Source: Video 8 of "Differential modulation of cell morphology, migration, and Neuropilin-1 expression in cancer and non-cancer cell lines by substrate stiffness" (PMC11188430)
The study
The authors culture human tumoral and non-tumoral cell lines on polyacrylamide hydrogels of 0.15, 3.43 or 80 kPa, coated with poly-L-lysine, and examine cell shape, migration and the receptor neuropilin-1 (NRP1). They also knock down NRP1 with siRNA in PC-3 cells, a line from a bone metastasis of prostate cancer.

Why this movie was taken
From its place in the numbering it is most likely part of the knockdown experiment, showing PC-3 cells on an 80 kPa gel in a control condition, probably mock-transfected (reagent without siRNA). The exact condition is inferred, not stated. It is a single phase-contrast view with no fluorescent marker and no printed labels, clock or scale bar. The methods give one image every 20 s for 2 h 30 min, which fits the 450 frames. Knockdown cultures were filmed about 48 h after seeding on gels.

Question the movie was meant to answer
How do individual cells change shape, what protrusions do they make, and do they move over the recording?

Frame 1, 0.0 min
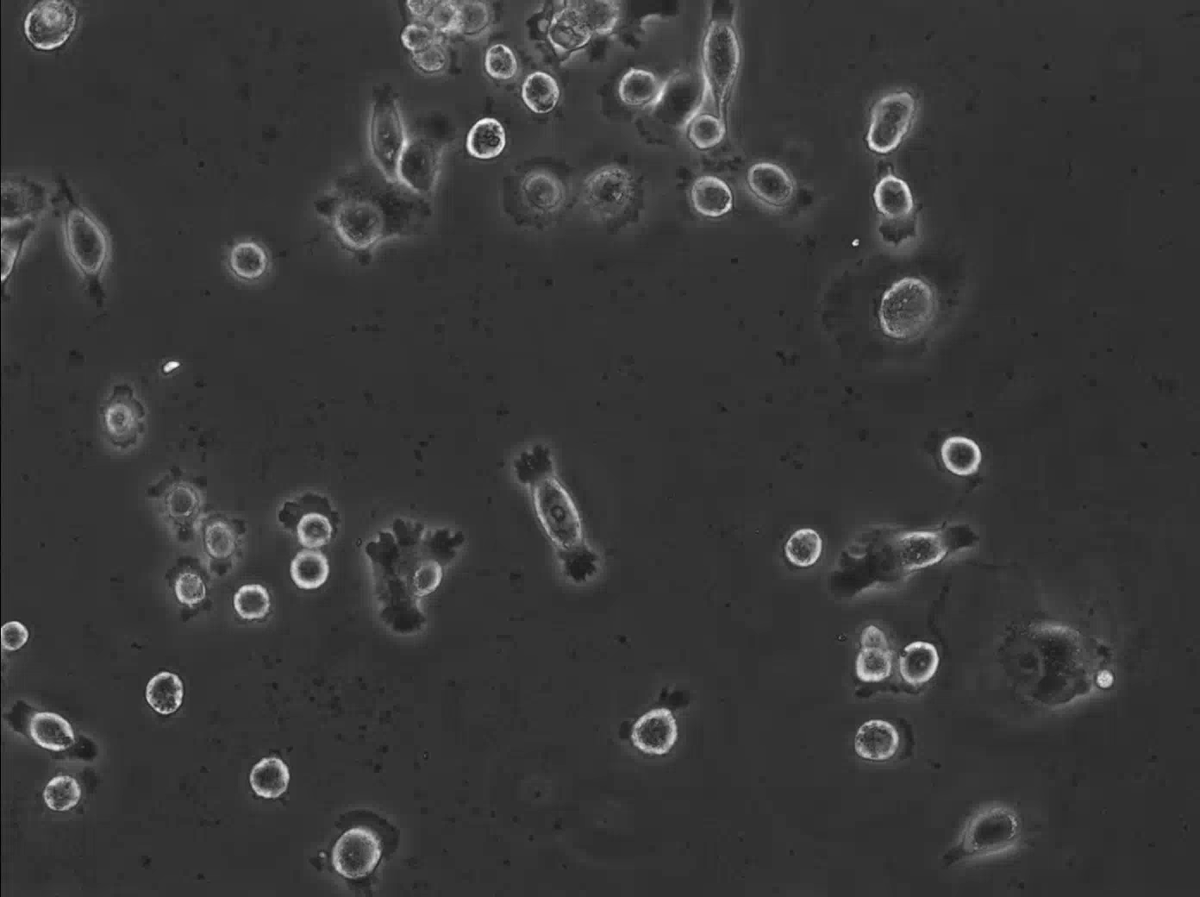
These are PC-3 prostate cancer cells, most of them isolated, on what is probably a stiff 80 kPa gel in a control condition. From other work, such cells advance when branched actin pushes out a thin lamellipodium, adhesions grip the substrate and transmit myosin-driven pull, and the rear lets go. Poly-L-lysine holds cells mainly by charge, so integrin grip probably depends on matrix proteins adsorbed from serum or secreted by the cells. NRP1, a co-receptor for semaphorins and VEGF, can also influence integrin adhesion, which is why a baseline of protrusion and movement matters for the knockdown.

At the start the population is strikingly mixed. Many cells are rounded and thick, with bright phase halos. They are too numerous to be all mitotic, so most are probably weakly spread, though some could be dividing or dying. Several of them still extend a thin, phase-dark lamella from one side or all around. Spindle-shaped cells carry ruffled, lobed fans at both ends, suggesting two competing fronts rather than one settled direction. In the close-up, an elongated cell has a broad dark lamella at one end and a smaller one at the other, near a very flat, widely spread cell. One frame cannot show which protrusions are advancing or whether any cell travels.

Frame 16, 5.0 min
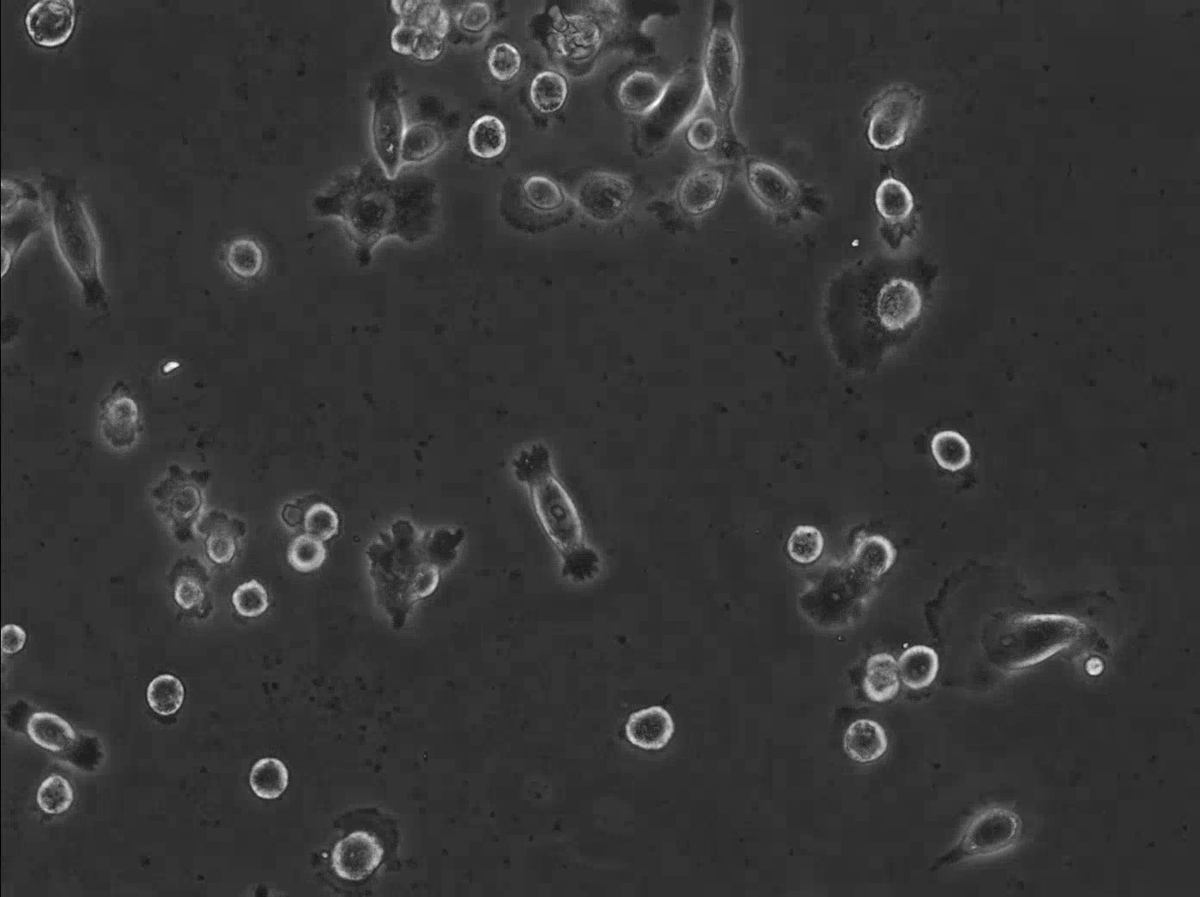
The clearest event is a detachment: the elongated cell beside the flat one loses its smaller end while keeping its broad lamella. That end narrows to a point by 2.7 min. Within the next 40 s it is gone, and the phase-bright body has recoiled into a rounded mass. The speed suggests adhesions failing under stored myosin tension rather than slow actin disassembly. The remaining lamella has pushed modestly outward, which would resolve the competition between two fronts, although a second, overlapping cell cannot be excluded.

The flat neighbour contracts more gradually, its centre drawing into a thick spindle. A very thin sheet with a dark, ruffled rim reaches well ahead of that centre on the side facing the elongated cell. The rim is faintly there from the first frame, so this cell already has a front on that side. Elsewhere, a round cell in the upper group flattens and puts out a lobed lamella, supporting weak spreading over mitosis for that cell, while another round cell withdraws its small protrusions. The central spindle cell keeps both fans and barely moves, so active edges alone do not produce travel.

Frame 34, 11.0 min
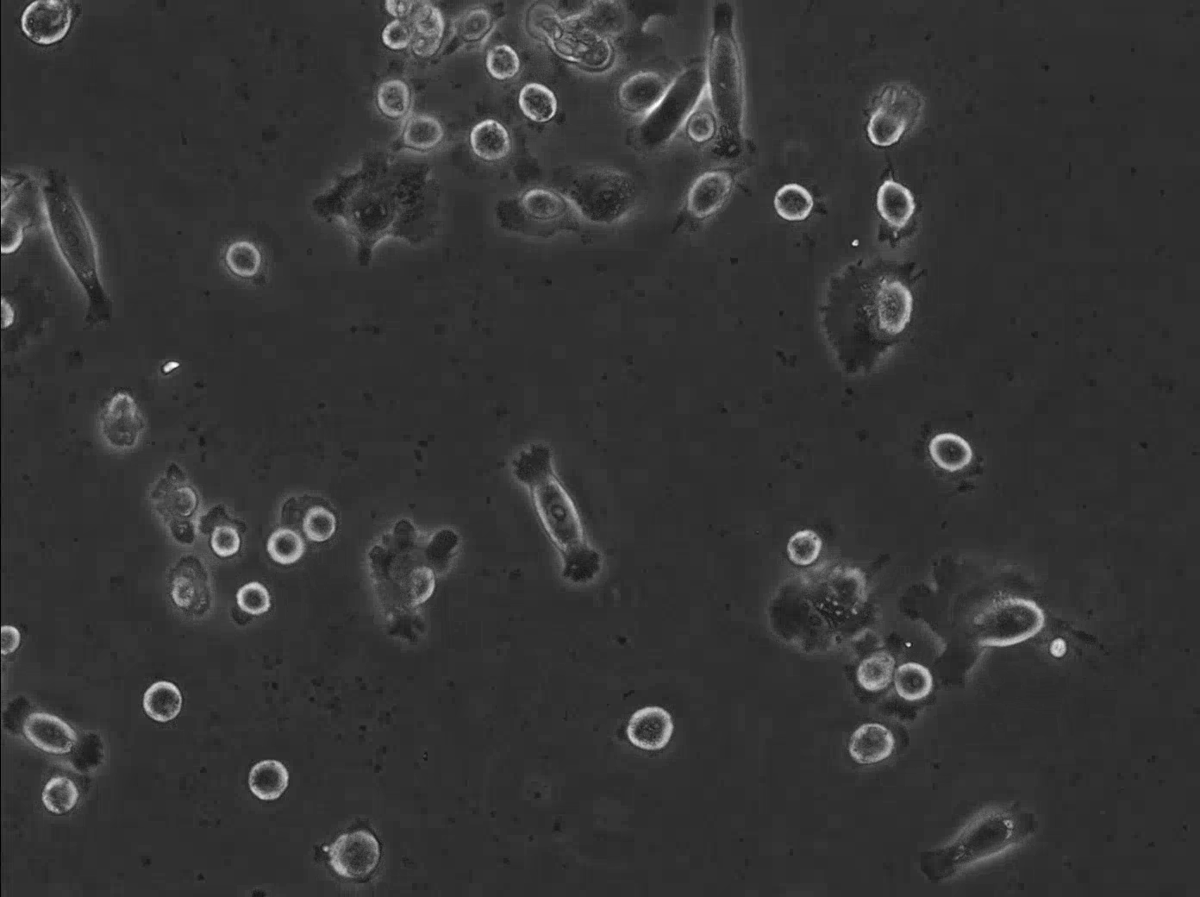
The cells are cycling between sudden release and renewed spreading. The cell that snapped loose earlier now respreads: its rounded body loses its halo and thins into the lamella over about five minutes, until granules show across a broad, flat sheet. That continuity favours one cell over two overlapping ones. Its flat neighbour withdraws the end away from that lamella, leaving thin strands that are probably retraction fibres. On the side facing that lamella, its thin ruffled rim gives way to separate new lobes. The front is therefore being remade on the same side while the rear lets go.

Two more spindle cells in the upper group recoil and round up, one between 6 and 7 min and one between 8 and 9 min. Each loses its hold beside a neighbour and shifts toward its free end. Myosin tension outrunning weak adhesion would explain this, and contact repulsion is possible. Near the lower edge, a teardrop cell flattens and its narrow tail widens into a lamella, so a rear can become a front. The central spindle still holds both fans in place.

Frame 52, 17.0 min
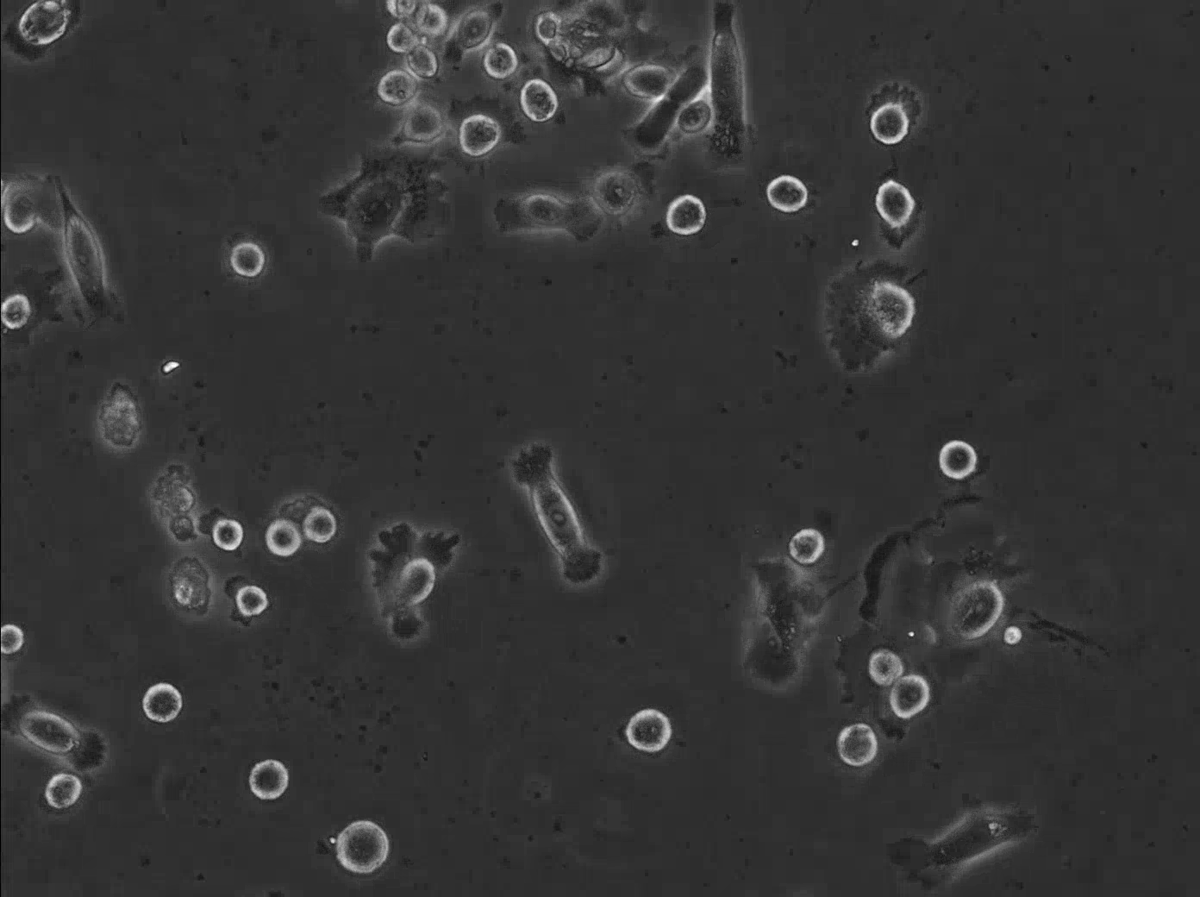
The flat neighbour now begins to travel behind a rebuilt front. From about 13 min its new lobes are replaced by a continuous, thin, phase-dark crescent facing the respread cell, the same side that carried its ruffled rim at the start, and probably a lamellipodium driven by branched actin. Its thick body follows and rounds into a shorter oval, while strands lengthen behind it. Loss of the rear, more than a change of direction, may be what allows it to move. A small round body at the rear moves along too, so it is probably tethered and dragged.

The granular respread cell pulls back the side facing this front and shifts away, stretching into a narrower shape and leaving a fine strand between them. Contact repulsion could explain this, but so could its own change of polarity.

In the upper group, an oval cell rounds up at about 11 to 13 min, losing its small extensions. The large cell at the lower edge also draws in its dark lamella and is a sphere by about 15 min; mitotic rounding and simple detachment cannot be told apart yet. Near the lower edge, the former teardrop cell extends its converted tail further while its other end holds, so it lengthens more than it travels. The central spindle remains locked between its two fans.

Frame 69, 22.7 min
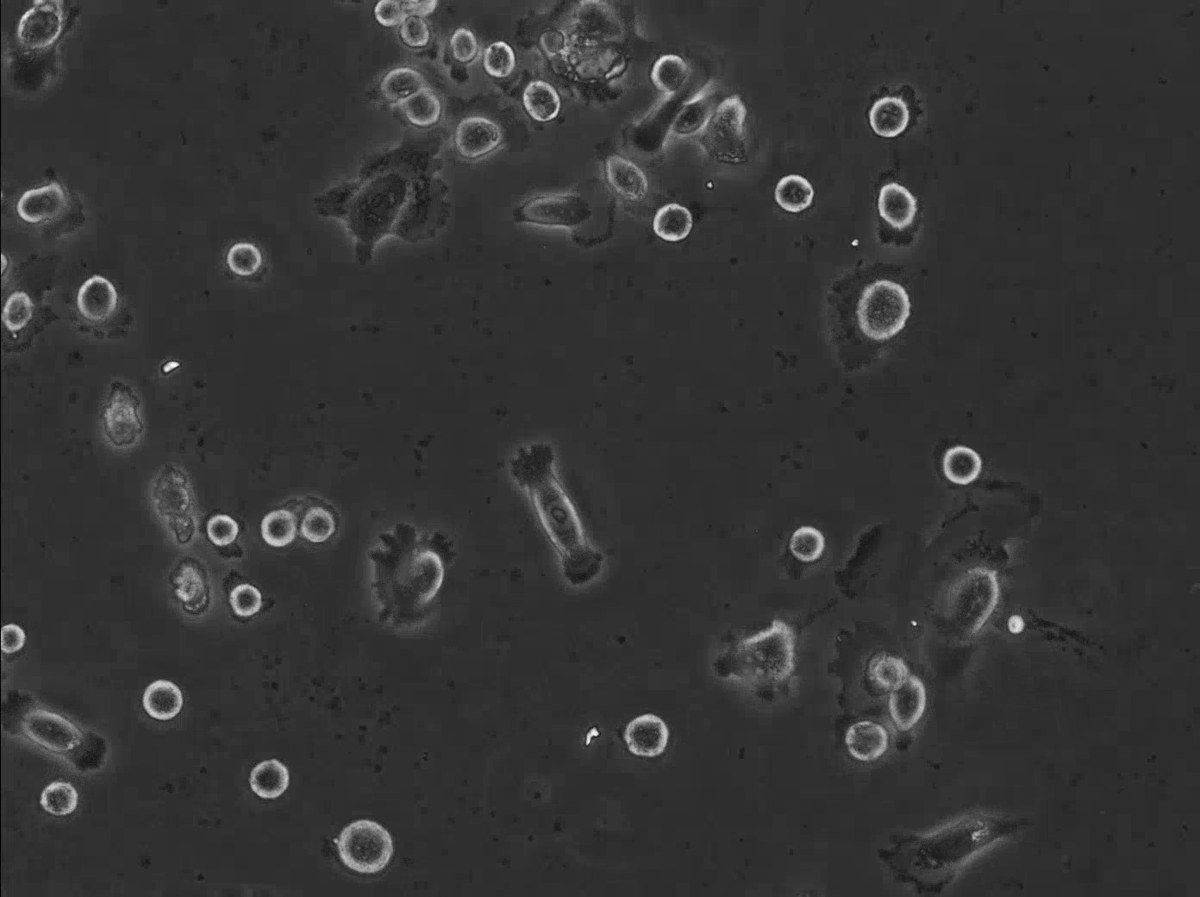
The granular cell now turns its shape change into displacement, in two phases. Until 20.0 min it slowly builds a lobed lamella on the side away from its flat neighbour while its opposite end narrows. By 20.7 min that end has let go, and the body has recoiled toward the new lobes, leaving a thin strand behind. Gradual protrusion followed by abrupt release fits actin-driven advance, then adhesions failing under myosin tension. Contact repulsion remains possible.

The flat neighbour's travel slows. Its dark crescent widens until about 20.7 min, then shrinks as a thin front appears along an adjacent side, so its polarity is probably still unsettled.

Recoil is common elsewhere: a long spindle at the left edge shortens by 19.0 min and rounds up, and a tall cell in the upper group loses its far end between 21.7 and 22.7 min. The cell left of the central spindle instead merges its separate lobes into one scalloped lamella. The central spindle stays anchored at both ends.

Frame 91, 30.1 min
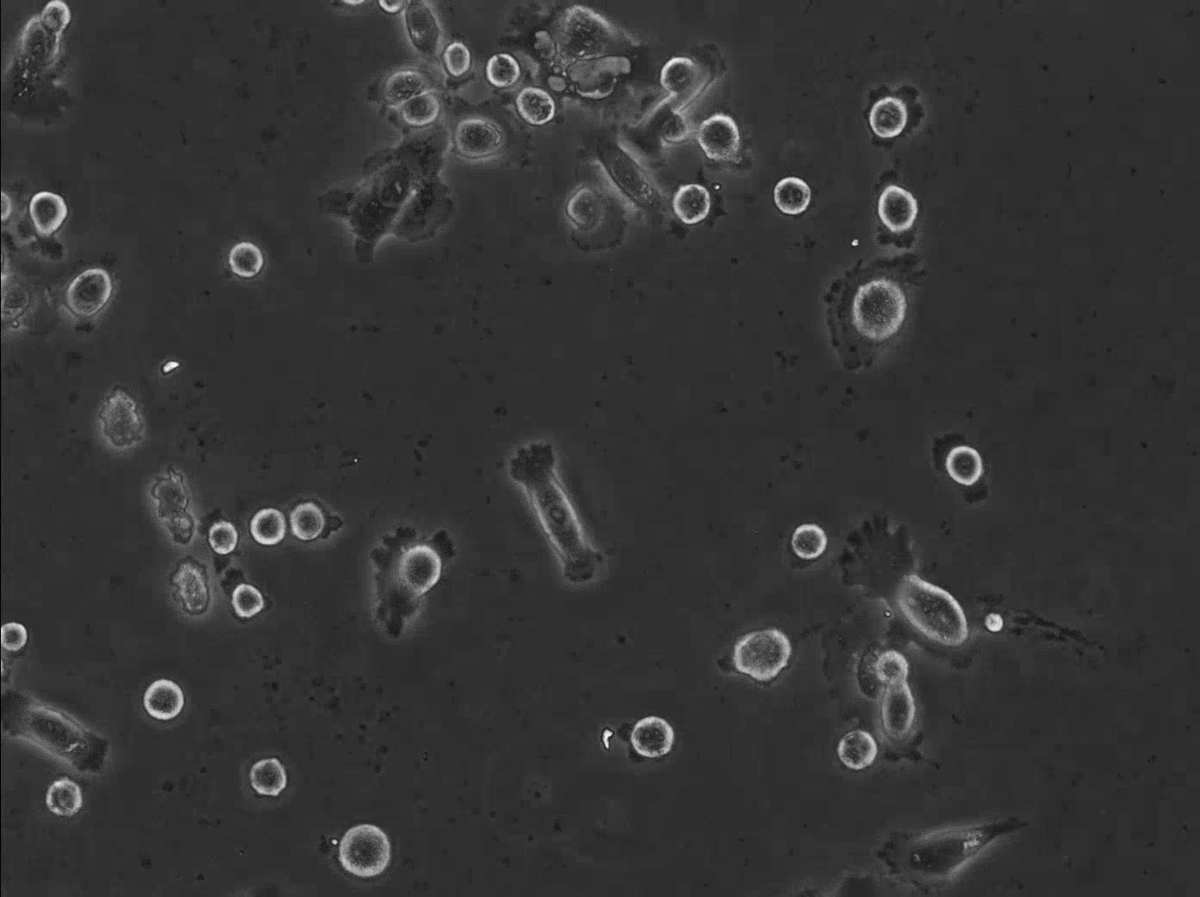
The flat neighbour now settles its polarity by choosing one of its two competing fronts. The crescent facing the granular cell spreads and joins its body by about 26 min, while the adjacent front thins to a strand and is gone by 27.7 min. The body then thickens into an oval aligned with the surviving front, which gathers into a compact, lobed fan as the cell shifts toward it. Local Rac-driven actin assembly at one edge, with myosin contraction elsewhere, probably explains this. The small rear body follows, supporting a tether.

The granular cell withdraws its lamella and rounds up almost in place, so its earlier recoil has not led to sustained migration. In the upper group, one elongated cell retracts an end and rounds within a broad lamella, while its neighbour stretches into a flat spindle. The scalloped lamella beside the central spindle separates into lobes again, so its merger was temporary. The spindle stays anchored, although its lower fan has shrunk.

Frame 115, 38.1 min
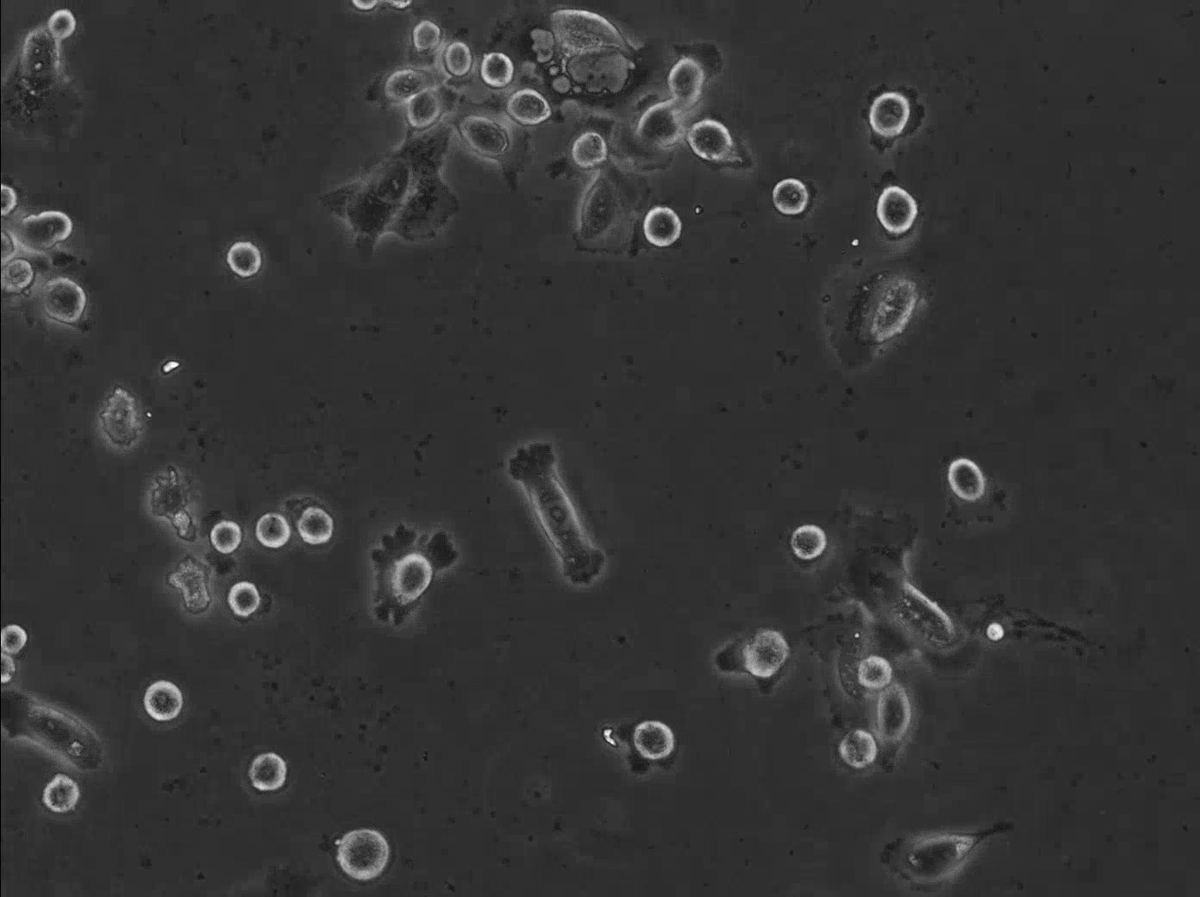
Several cells now convert lobed protrusions into continuous sheets and flatten into them, so spreading outweighs travel. The clearest is the large round cell at the right: by 34.1 min the separate lobes around it give way to a thin sheet on one side, while protrusions on the other side shrink. Its body stays at the far edge, elongates and loses its halo as granules appear toward the sheet. This fits actin-driven spreading with falling cortical tension, and shows polarity without lasting displacement.

The flat neighbour does likewise: its lobed fan fades into a broad, thin lamella from about 32.7 min and its body slims, yet its rear body is hardly dragged, so its advance has mostly stalled.

In the upper group, two neighbours exchange states. The flat spindle lets go of its lower end by 32.7 min and rounds up, while the cell beneath flattens, so rounding is reversible here. A nearby round cell first extends a dark lobe, then moves toward it, a short step of real migration. The central spindle remains anchored.

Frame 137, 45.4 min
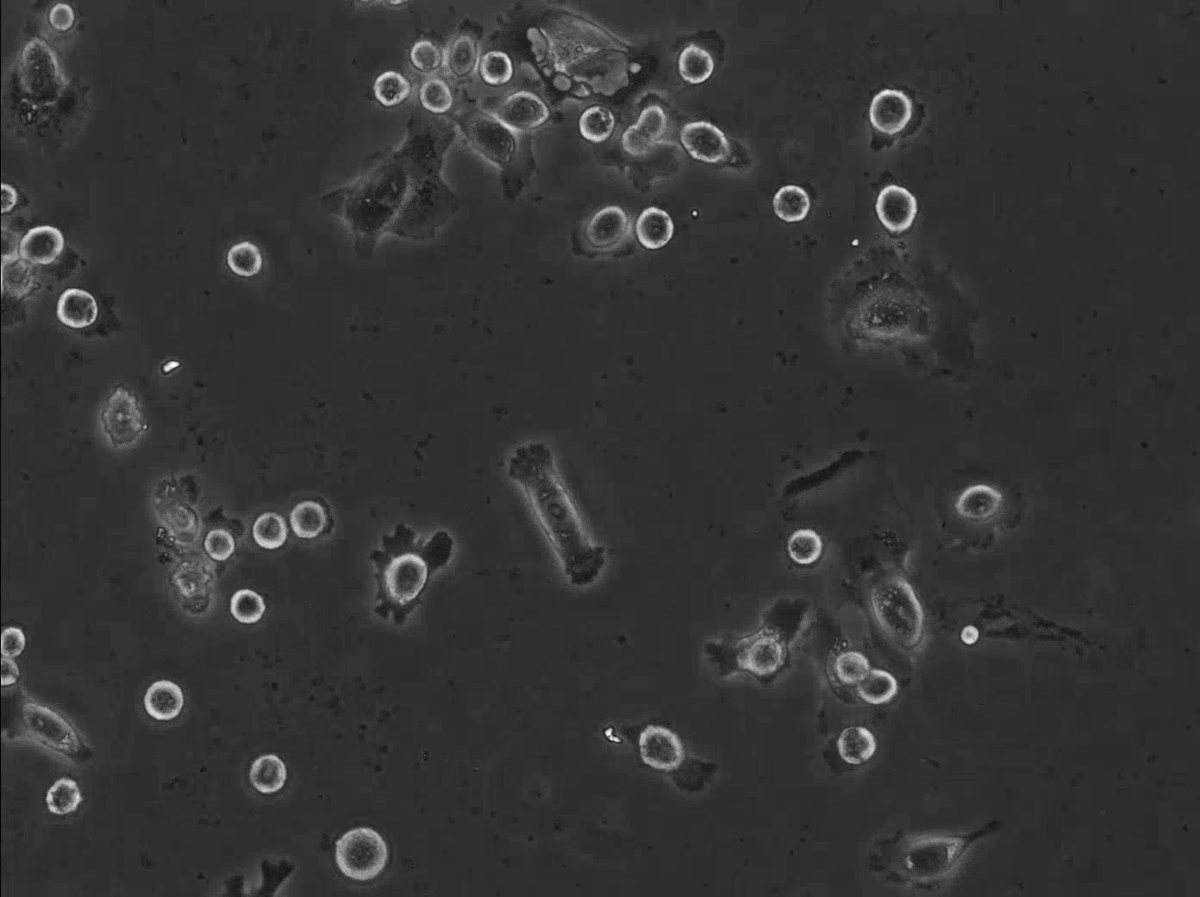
The large spreading cell at the right now loses the one-sided polarity noted earlier. It opens a second sheet on its bare side: a thin dark edge appears away from the body at 40.4 min and becomes a broad, faint lamella by 45.4 min, while the body flattens and loses its remaining halo. Protrusion on both sides enlarges its footprint without much travel, probably because actin assembly is no longer confined to one front.

The flat neighbour recovers from its stall. A dark band builds well ahead of its body from 41.8 min, probably the thickened or ruffling rim of a lamella too thin to see clearly. The body shortens and shifts slightly, and the small rear body follows, so the tether still holds.

Below it, a narrow cell recoils into a sphere between 40.4 and 41.8 min. In the upper group, two touching cells separate, and the recently flattened cell draws in and rounds up, showing that spreading is reversible too. The central spindle remains anchored.

